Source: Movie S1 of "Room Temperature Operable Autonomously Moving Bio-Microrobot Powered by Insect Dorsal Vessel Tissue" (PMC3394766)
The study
The authors excise the whole dorsal vessel tissue from larvae of the moth Ctenoplusia agnata, place it on a soft silicone (PDMS) microstructure, and test whether it can serve as the driving force of a small many-legged robot. They measure how the microstructure deforms and moves.

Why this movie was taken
It is part of the first tests of the prototype, after 10 days of culture (tissue kept at 25°C). The prototype is a base 12.5 mm long and 0.90 mm wide carrying two rows of micropillars (72 in all, each 100 µm in diameter). Here it has not been inverted: the base is stuck to the bottom of the petri dish and the pillars are uppermost, with the tissue lying on them. Single colour view through a digital zoom microscope, taken diagonally from the top right; no fluorescent marker is described. The paper does not identify the dark brown material. Scale bar 500 µm; frame interval not stated.

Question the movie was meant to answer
Do the micropillars carrying the tissue move, and if so, which ones, in what direction and with what timing?

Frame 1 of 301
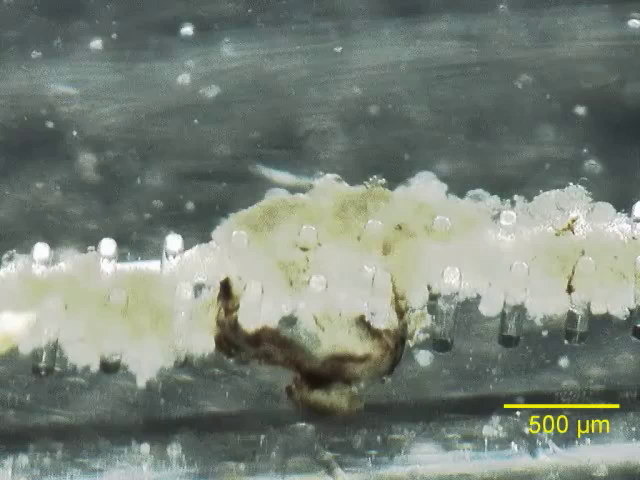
The dorsal vessel is the caterpillar's heart, a muscular tube along the back that pumps haemolymph forward. Its wall is made of striated muscle cells, flanked in the animal by alary muscles, pericardial cells and fat body. In insects the beat is generally myogenic: the muscle depolarises itself, calcium enters the cytoplasm, and actin and myosin shorten the wall in a wave. That is why excised tissue can keep beating without nerves, and insect cells tolerate 25°C well. Here the tissue lies among flexible PDMS pillars on a fixed base, so any shortening should bend the pillars it grips, and elastic recoil should return them as the muscle relaxes.

After 10 days of culture, the tissue still forms a continuous mass along both pillar rows. It wraps many shafts and leaves rounded tips exposed, so it is placed to transmit force. Its opaque, lobed bulk is probably largely fat body, hiding the contractile tube, and it is thickest around the middle pillars. The dark brown strip hanging from this part is unidentified; melanised tissue is one possibility. The visible pillars stand roughly upright, but a single frame cannot reveal whether the muscle is relaxed, contracting or silent.

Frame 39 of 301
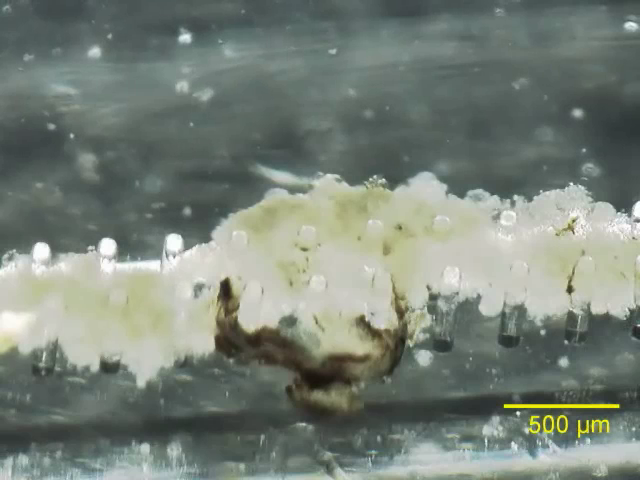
The dorsal vessel is beating, at two separate places. The first stroke begins about frame 7 in the thick middle region. Its margin lobe nearest the exposed pillars is drawn about 11 µm along the row toward the middle of the mass, and the embedded pillar tips move with the tissue. The tip below that lobe shifts about 6 µm inward and across toward the other row. Everything recoils by about frame 20, which fits striated muscle shortening and then releasing bent PDMS and stretched tissue.

A second stroke follows about frame 25 in the thinner tissue beside the exposed pillars, on the other side of the brown strip. There the gripped pillar next to the small grey patch bends about 12 µm away from the strip, while the outermost gripped pillar in the same row moves about 6 µm toward it, so the muscle probably shortens between them. Both are back by about frame 36.

The exposed pillars and the brown strip stay still, so the whole view is not shifting. The current frame shows the pause after both strokes.

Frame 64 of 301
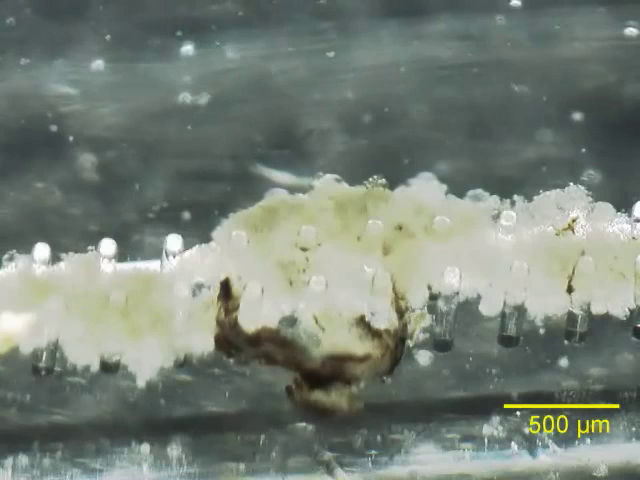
The dorsal vessel delivers its second main stroke, about 33 frames after the first. From about frame 40 the margin lobe moves roughly 11 µm toward the middle of the thick region, reaches its limit by about 44 and is back by 52. The embedded pillar tips converge with it: the one below the lobe by about 6 µm, the next mostly across toward the other row by about 5 µm, and the one beyond by about 4 µm back along the row in the opposite sense. This is the pattern expected if muscle within the bulk shortens toward its own centre. The quick pull and slower return fit contraction followed by elastic recoil.

The thinner tissue beside the exposed pillars then starts its own second stroke at about frame 62. In the current frame its gripped pillar next to the grey patch is already bent about 13 µm away from the brown strip. It fires some 22 frames after the main site, and the two are clearly not one simultaneous twitch.

The exposed pillars stay put, probably because too little tissue grips them, and suspended particles drift on smoothly.

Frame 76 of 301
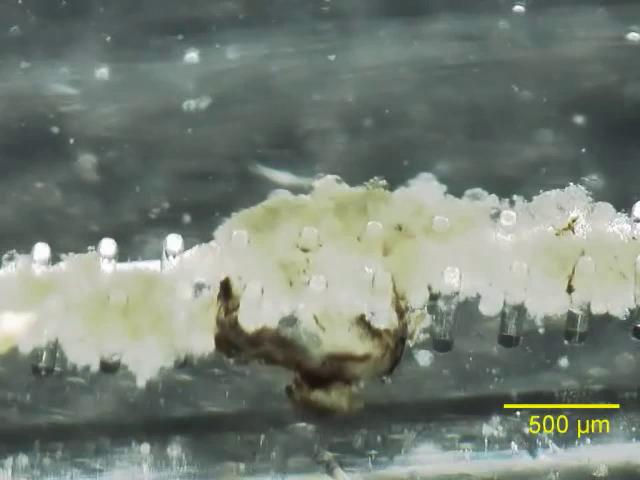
The dorsal vessel completes one stroke and starts another, in different places. In the thinner tissue beside the exposed pillars, the gripped pillar next to the grey patch reaches its greatest bend, about 16 µm, near frame 66. It springs back by about 74 as the muscle there relaxes.

The thick middle region begins its third stroke at about frame 73, while the first site is still recoiling. In the current frame its margin lobe is drawn about 11 µm toward the middle of the mass and the far margin about 8 µm the opposite way, with the embedded pillar tips between them displaced by about 4 to 6 µm. The two sides move in together, within the two frames or so that the movie can resolve, so no travelling wave can be made out.

The third main stroke comes about 33 frames after the second, the same gap as before. A regular pacemaker probably drives this site, because repeated tugging by the neighbouring segment would give the neighbour's timing instead. The exposed pillars and brown strip hold still, so the pulls are local.

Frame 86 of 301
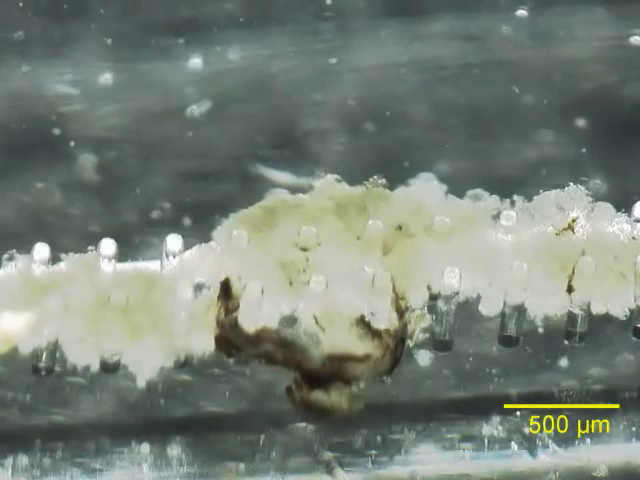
The dorsal vessel muscle in the thick middle region holds its third contraction briefly and then relaxes. The margin lobe stays about 12 µm inward until roughly frame 81, then returns to within about 3 µm of rest by the current frame. The embedded pillar tips and the far margin spread apart again with it. The pull took about four frames to build and the release takes longer, as expected when calcium is pumped out of the cytoplasm, cross-bridges detach, and bent PDMS shafts and stretched tissue supply the recoil.

The lobe moves roughly twice as far as any pillar tip, so a good part of the shortening probably goes into deforming soft bulk rather than bending shafts. The thinner tissue beside the exposed pillars rests throughout, so the main site can contract without its neighbour. The exposed pillars and the brown strip do not move.

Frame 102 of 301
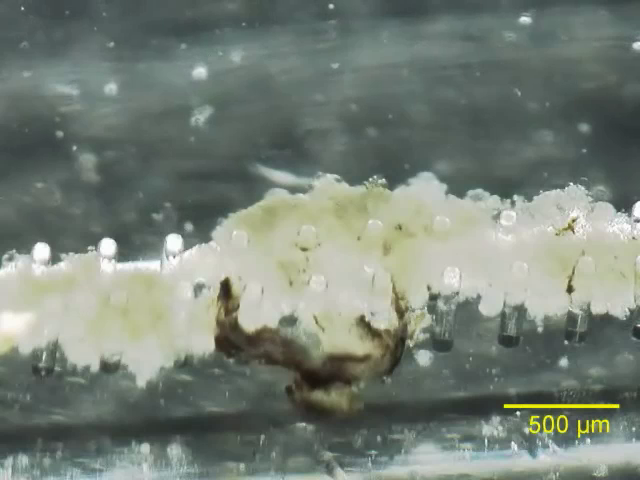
The dorsal vessel rests at both contracting sites. The thick middle region settles the last couple of micrometres back to its relaxed shape, and the gripped pillar beside the grey patch stays near its unloaded position. This is the relaxed phase between beats: the main site has so far fired about every 33 frames and the site in the thinner tissue at an interval of about 37, so neither is yet due. During such a pause the pacemaker cells would be depolarising slowly toward threshold, although nothing in this movie reports membrane voltage.

The return of the shafts to the same resting place after each stroke argues against a growing contracture or slow remodelling of the tissue.

The medium keeps moving while the muscle is still. Particles away from the tissue drift roughly 35 to 50 µm toward it during this pause, while those just beyond the exposed pillars barely move. A current that runs on between strokes is more likely slow convection or settling than pumping.

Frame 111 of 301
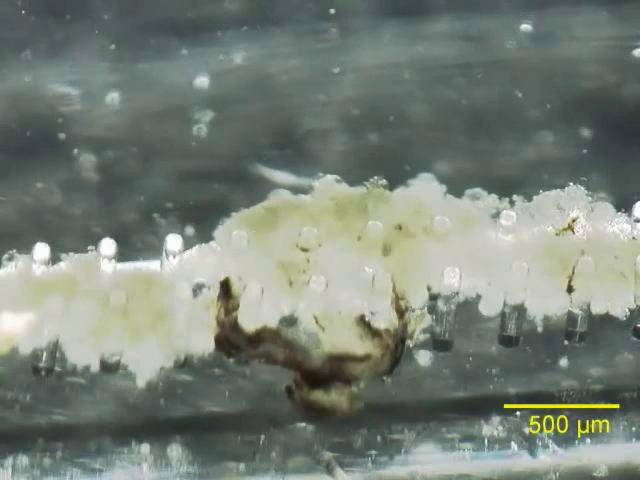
The dorsal vessel contracts at both of its active sites almost together. In the thinner tissue beside the exposed pillars, the gripped pillar next to the grey patch starts to bend away from the brown strip at about frame 104 and moves about 11 µm. The thick middle region follows within two or three frames for its fourth stroke, with its margin lobe drawn about 12 µm inward and its embedded pillar tips converging by about 4 to 6 µm. In the current frame the main site is still held in, while the other has already fallen back about halfway.

Earlier the second site fired some 20 frames after the main one; now it fires slightly before. Such a change in order is not what a single wave passing down an intact heart would give. The two stretches of muscle probably follow their own pacemakers, at about 33 frames per beat for the main site and close to 40 for the other, and coincide here only by chance.

Particles drift about 40 µm steadily through both strokes, so neither visibly drives the flow.

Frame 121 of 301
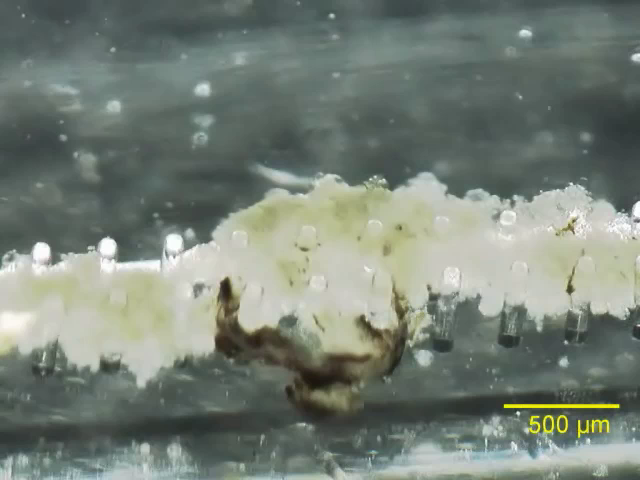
The dorsal vessel relaxes at both sites after the nearly simultaneous strokes. The pillar beside the grey patch, already on its way back, reaches rest by about frame 115. The margin lobe and the embedded pillar tips of the thick middle region return by about 118. The order of release follows the order of contraction, since the thinner stretch began slightly earlier, and each site is displaced for only about 10 to 12 frames.

The pillars return to their earlier resting places, so the PDMS and the passive tissue seem to recoil elastically without keeping a set. The first exposed pillar beside the mass has not moved by even a micrometre although the tissue next to it has been pulled about 12 µm. It is probably barely gripped by the contracting tissue, rather than too stiff to bend, because its embedded neighbours do bend.

Particles drift another 25 to 40 µm smoothly toward the tissue, without reversing during the relaxation.

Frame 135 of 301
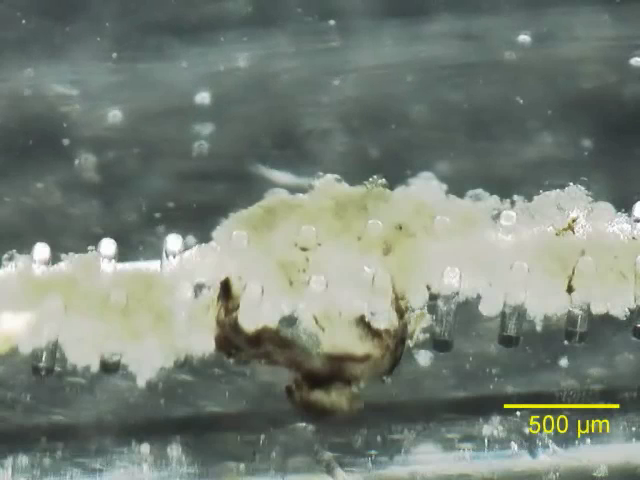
The dorsal vessel rests at both sites between beats. The embedded pillar tips, the margin of the thick region and the gripped pillar beside the grey patch all stay within about 2 µm of their relaxed positions. The gripped shafts therefore carry little added load, as expected while the muscle is relaxed.

A quiet spell of this length fits the rhythm already seen. Each main stroke displaces the tissue for about 12 frames and leaves some 20 frames of rest in a 33-frame cycle, so the muscle spends most of its time relaxed. The pause is part of the cycle, not a sign of failing tissue after 10 days in culture.

The only clear movement is in the medium: particles drift about 35 to 40 µm toward the tissue on one side and about 20 µm on the other. They keep moving while the muscle is relaxed, so slow convection or settling remains likelier than pumping.

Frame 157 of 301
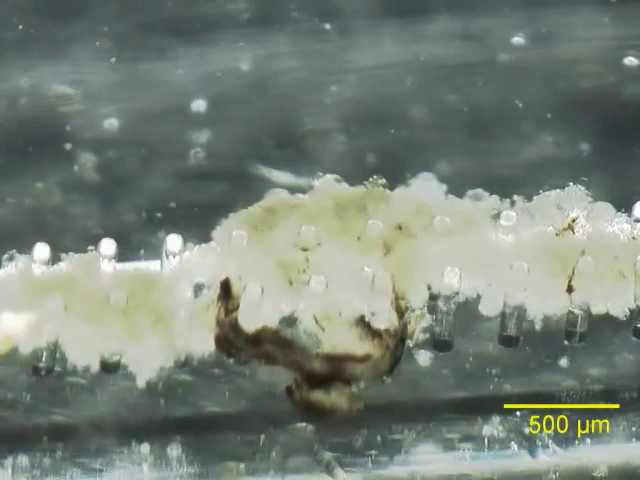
The dorsal vessel beats at both sites, first in the thick middle region. This fifth main stroke starts about frame 138 and peaks around 142, with the margin lobe drawn about 12 µm inward, the far margin about 9 µm the opposite way, and the embedded tips converging between them by about 4 to 6 µm. It has recoiled by about 151. The stroke comes about 33 frames after the fourth, so the pacemaker at this site keeps steady time.

The thinner tissue beside the exposed pillars starts some six frames later, at about 144, and bends its gripped pillar about 13 µm away from the brown strip before returning by the current frame. This is about 40 frames after its own previous stroke. At the last pair of strokes this site led slightly; now it lags, as two independent rhythms of different period would produce.

The exposed pillars and the brown strip hold still, and particles drift about 25 to 40 µm without jolts.

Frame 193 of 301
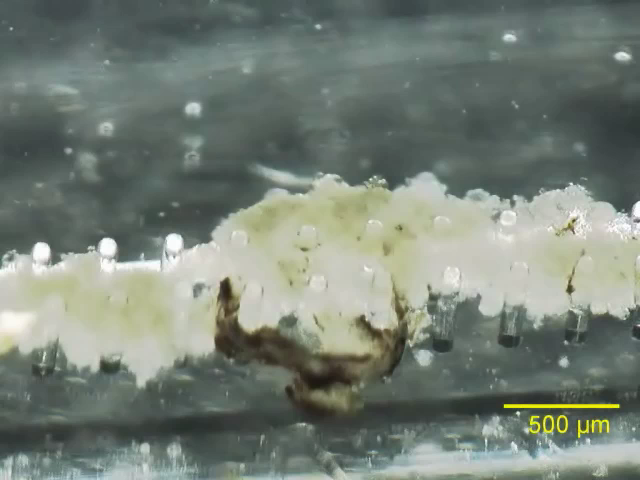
The dorsal vessel gives one more stroke at each site. The thick middle region contracts for the sixth time from about frame 171: its margin lobe moves about 13 µm toward the middle, the embedded pillar tips converge by about 5 to 6 µm, and all are back by about 182. The thinner tissue beside the exposed pillars then starts at about 183, as the main site finishes. It bends its gripped pillar about 14 µm away from the brown strip, and in the current frame only about 3 µm of that bend is left.

The gaps are again about 33 frames for the main site and 40 for the other. The lag between them has grown from about 6 to about 12 frames in one cycle, roughly the difference in their periods. Each site therefore seems to run freely, without being reset by its neighbour's pull or by a conducted signal.

Particles on one side of the mass drift about 30 µm along the rows and slightly toward the tissue; on the other they travel about 40 µm along the rows and slightly away. This looks like a slow circulating current, perhaps convection.

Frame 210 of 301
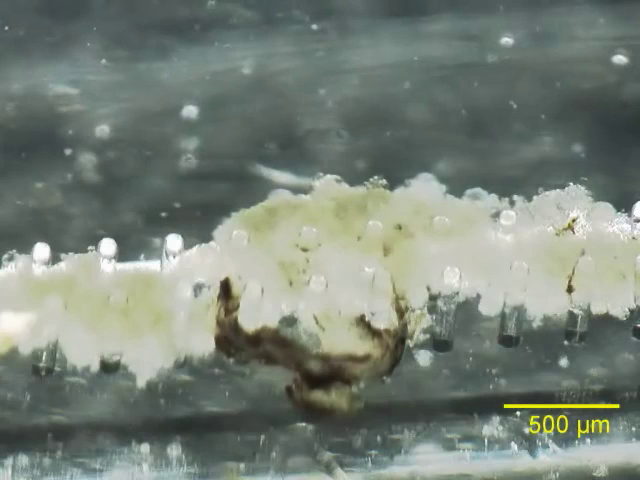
The dorsal vessel makes its seventh main stroke in the thick middle region, after resting for the first part of the interval. From about frame 203 the margin lobe is drawn about 13 µm along the row toward the middle of the mass, and the far margin comes about 8 µm the other way. Between them, the embedded pillar tip under the lobe shifts about 6 µm inward and across, the next about 5 µm across, and the one beyond about 5 µm back along the row. In the current frame the muscle still holds this shortening and release is only beginning.

The stroke comes about 32 frames after the sixth, so the rhythm stays regular and no beat has been skipped. The gripped pillars in the row on the brown strip's side of the mass move by only a micrometre or two, so the force reaches mainly the other row.

The thinner tissue beside the exposed pillars finishes settling and then rests. The exposed pillars hold still, and particles beyond the tissue drift smoothly by about 20 µm.

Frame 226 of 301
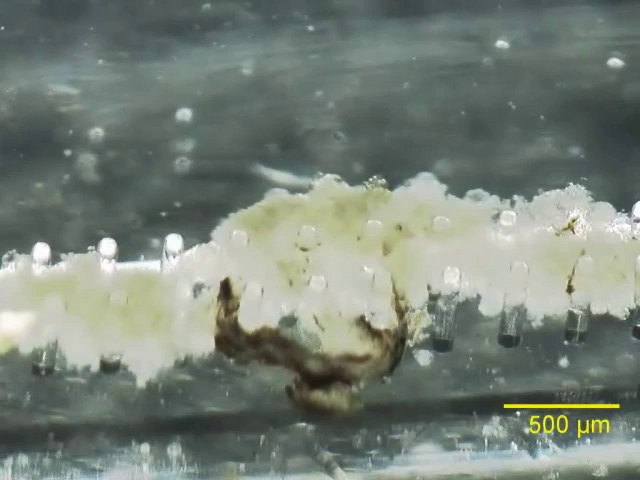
The dorsal vessel muscle in the thick middle region relaxes, completing its seventh main stroke. The margin lobe moves back outward by about 12 µm, and the embedded pillar tips spread to their resting places by about frame 216. The soft margin moves roughly twice as far as any shaft, so part of the force is probably spent deforming passive bulk rather than bending PDMS.

The thinner tissue beside the exposed pillars starts its next stroke at about frame 224. By the current frame its gripped pillar has bent only about 4 µm away from the brown strip, well short of earlier strokes there. This comes about 40 frames after its previous one and about 20 frames after the main site fired. The lag has kept widening, as expected of two rhythms running at different rates.

The exposed pillars and the brown strip hold still. Particles drift about 25 µm along the rows without reversing, a current that takes no visible notice of either site.

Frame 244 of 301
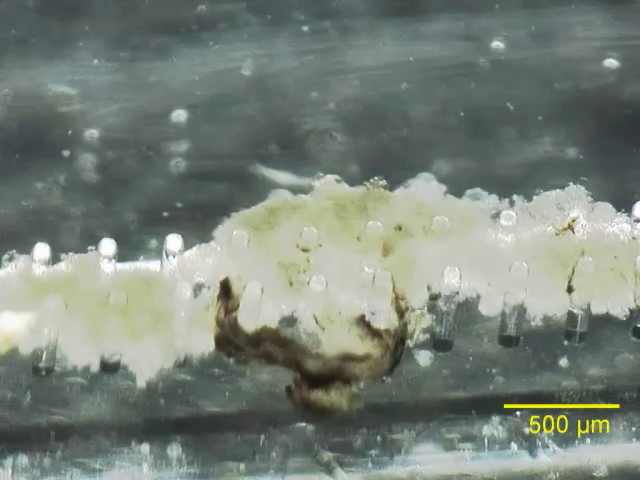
The dorsal vessel completes a stroke in the thinner tissue and begins another in the thick region. Beside the exposed pillars, the pillar next to the grey patch is bent fully, about 13 µm, by frame 228 and returns by about 238. The picture barely changes for three or four frames around 231 to 233, particles included, so playback probably stalled and the long hold may not be real.

The thick middle region then starts its eighth main stroke at about frame 241. In the current frame the margin lobe sits about 10 µm toward the middle of the mass, the far margin has moved about 6 µm the other way, and the embedded pillar tips are converging by about 4 to 6 µm. The gap since the seventh is about 38 frames, or about 34 without the stalled frames, so a slower pacemaker need not be invoked.

The exposed pillars and the brown strip hold still, and particles drift about 20 µm, independent of either pull.

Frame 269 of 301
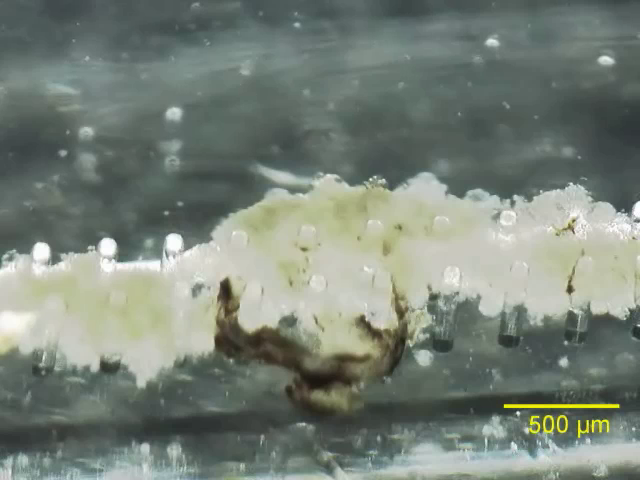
The dorsal vessel finishes its eighth main stroke and begins another in the thinner tissue. In the thick middle region the margin lobe reaches about 12 µm inward near frame 245. It and the embedded pillar tips then return to rest by about 254. The tips on opposite sides of the mass move in opposite senses, inward during the pull and apart on release. This is what internal shortening toward a centre would do and a shift of the view would not.

After a pause of more than ten frames with both sites relaxed, the gripped pillar beside the grey patch starts to bend away from the brown strip at about frame 267. It has moved about 12 µm in the current frame, with the next gripped pillar along its row following by a few micrometres. This site leads this time, since the main site is still resting.

Particles keep drifting about 25 µm along the rows without reversing, through both the strokes and the pause.

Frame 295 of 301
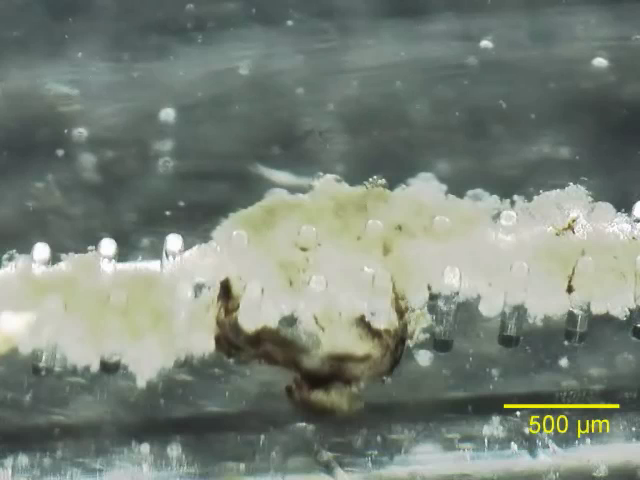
The dorsal vessel beats at both sites again, and the two strokes overlap. The thinner tissue beside the exposed pillars, already contracting, bends the pillar next to the grey patch to about 15 µm by frame 273, and the shaft recoils by about 279. The thick middle region starts its ninth main stroke at about 274, while its neighbour is still shortened. Its margin lobe moves about 12 µm inward, the far margin about 9 µm the other way, and the embedded pillar tips converge by about 4 to 6 µm, peaking near 279. All have returned to within about 2 µm by 287, and the current frame shows relaxed muscle.

The ninth stroke comes about 33 frames after the eighth, although the neighbour fired some seven frames earlier. The earlier contraction therefore neither triggers nor visibly delays this one, which strengthens the case for two uncoupled pacemakers.

Particles away from the tissue drift smoothly by about 25 to 30 µm along the rows, still fitting a current the vessel does not drive.

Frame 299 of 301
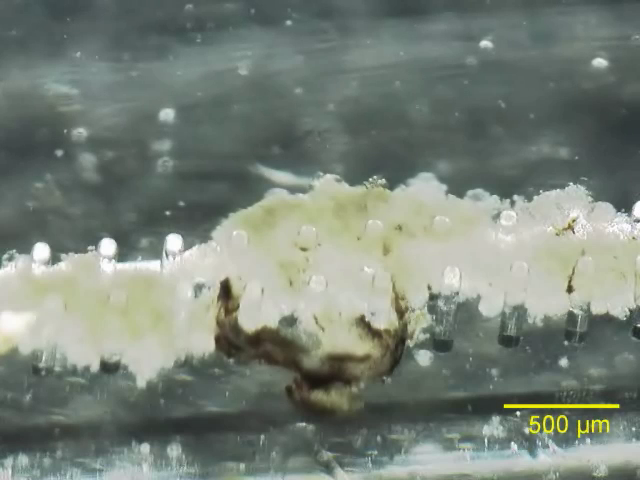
The dorsal vessel is resting over these last few frames. The margin and embedded pillar tips of the thick region, and the gripped pillar beside the grey patch in the thinner tissue, all sit at their relaxed positions. The exposed pillars and the brown strip are unchanged too.

The interval falls inside the pause of both rhythms: the main site last relaxed about ten frames ago and the other about 18, and neither is due to fire again yet. Stillness here is therefore the relaxed part of the cycle, not silent or exhausted muscle. The shafts returned to the same rest positions after each of nine main strokes, so the tissue shows neither contracture nor weakening over the movie. Suspended particles creep by only a few micrometres at most.

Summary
The dorsal vessel is the caterpillar's heart. Its striated muscle is generally myogenic, as shown in the fly larva (PMC4758921), and dorsal vessel cells from moth larvae can contract spontaneously for 18 days at room temperature (PMC3280324). Here, after 10 days in culture, the excised tissue is clearly beating and bending the PDMS pillars it grips.

Two stretches contract. The thick middle region gives nine strokes, peaking near frames 11, 44, 78, 110, 142, 175, 208, 245 and 279. The thinner tissue beside the exposed pillars gives seven, peaking near 30, 66, 107, 147, 187, 230 and 272. Each stroke pulls in over about four frames and recoils over some six to ten, back to the same rest position, so there is no contracture or weakening. The movements are small, and a look at widely spaced frames falls mostly on the pauses. The exposed pillars and the brown strip stay still.

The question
Yes, the pillars gripped by the tissue move.

Which and where: in the thick region, the embedded tips of the exposed pillars' row converge. The tip under the margin lobe moves about 6 µm inward and across toward the other row, the next about 4 to 5 µm across, and the one beyond about 5 µm back along the row. The soft margin moves further, about 12 µm on one side and 9 µm on the other. "Across" may partly mean down toward the base, which this diagonal view cannot separate. The tips in the row on the brown strip's side of the mass move by only a micrometre or two. In the thinner tissue, the pillar next to the grey patch bends about 11 to 16 µm away from the brown strip, the next about 4 µm the same way, and the outermost about 5 to 6 µm back toward it. The exposed pillars move less than a micrometre.

Timing: the thick region beats every 33 frames or so, and the thinner tissue every 40 or so. One longer gap, near frames 204 to 242, includes a few stalled frames. The lag of the second site behind the first runs from about 20 frames to slightly ahead (104), then about 6 (144), 12 (183), 20 (224) and ahead again (267), so the two are not synchronised. Within each site the pillars move together to within about two frames, so no travelling wave is resolved. The real rate is unknown because the frame interval is not stated.

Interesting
1. The two sites keep different rhythms and neither resets the other, even when their strokes overlap (frames 104 to 115 and 267 to 287). An intact heart usually passes a wave along its length. Conduction has probably been broken between them, perhaps by damage or tissue loss near the brown strip, leaving two pacemakers. I am confident of the two rhythms, less so of the cause. Calcium imaging along the vessel, and pacing one end while watching the other, would test it.

2. The soft margin moves about twice as far as any pillar tip in the thick region. The lobed bulk, possibly fat body, may absorb part of the stroke. Confidence is low to moderate. Lipid and actin staining, and trimming the bulk before measuring pillar bending again, would test this.

3. Suspended particles change course together. They move toward the tissue until about frame 135, then turn along the rows and continue to 299. Both beats keep their pace through the turn, and the particles show no clear jolt at each stroke, so convection or dish disturbance is likelier than pumping. Tracking particles with the tissue absent or its beat blocked would test this.

4. Small brown spots lie within the tissue away from the main strip. They could be local melanisation after excision, from phenoloxidase in haemocytes or damaged tissue, or merely debris. Confidence is low. A phenoloxidase inhibitor, haemocyte staining and a viability dye would discriminate.

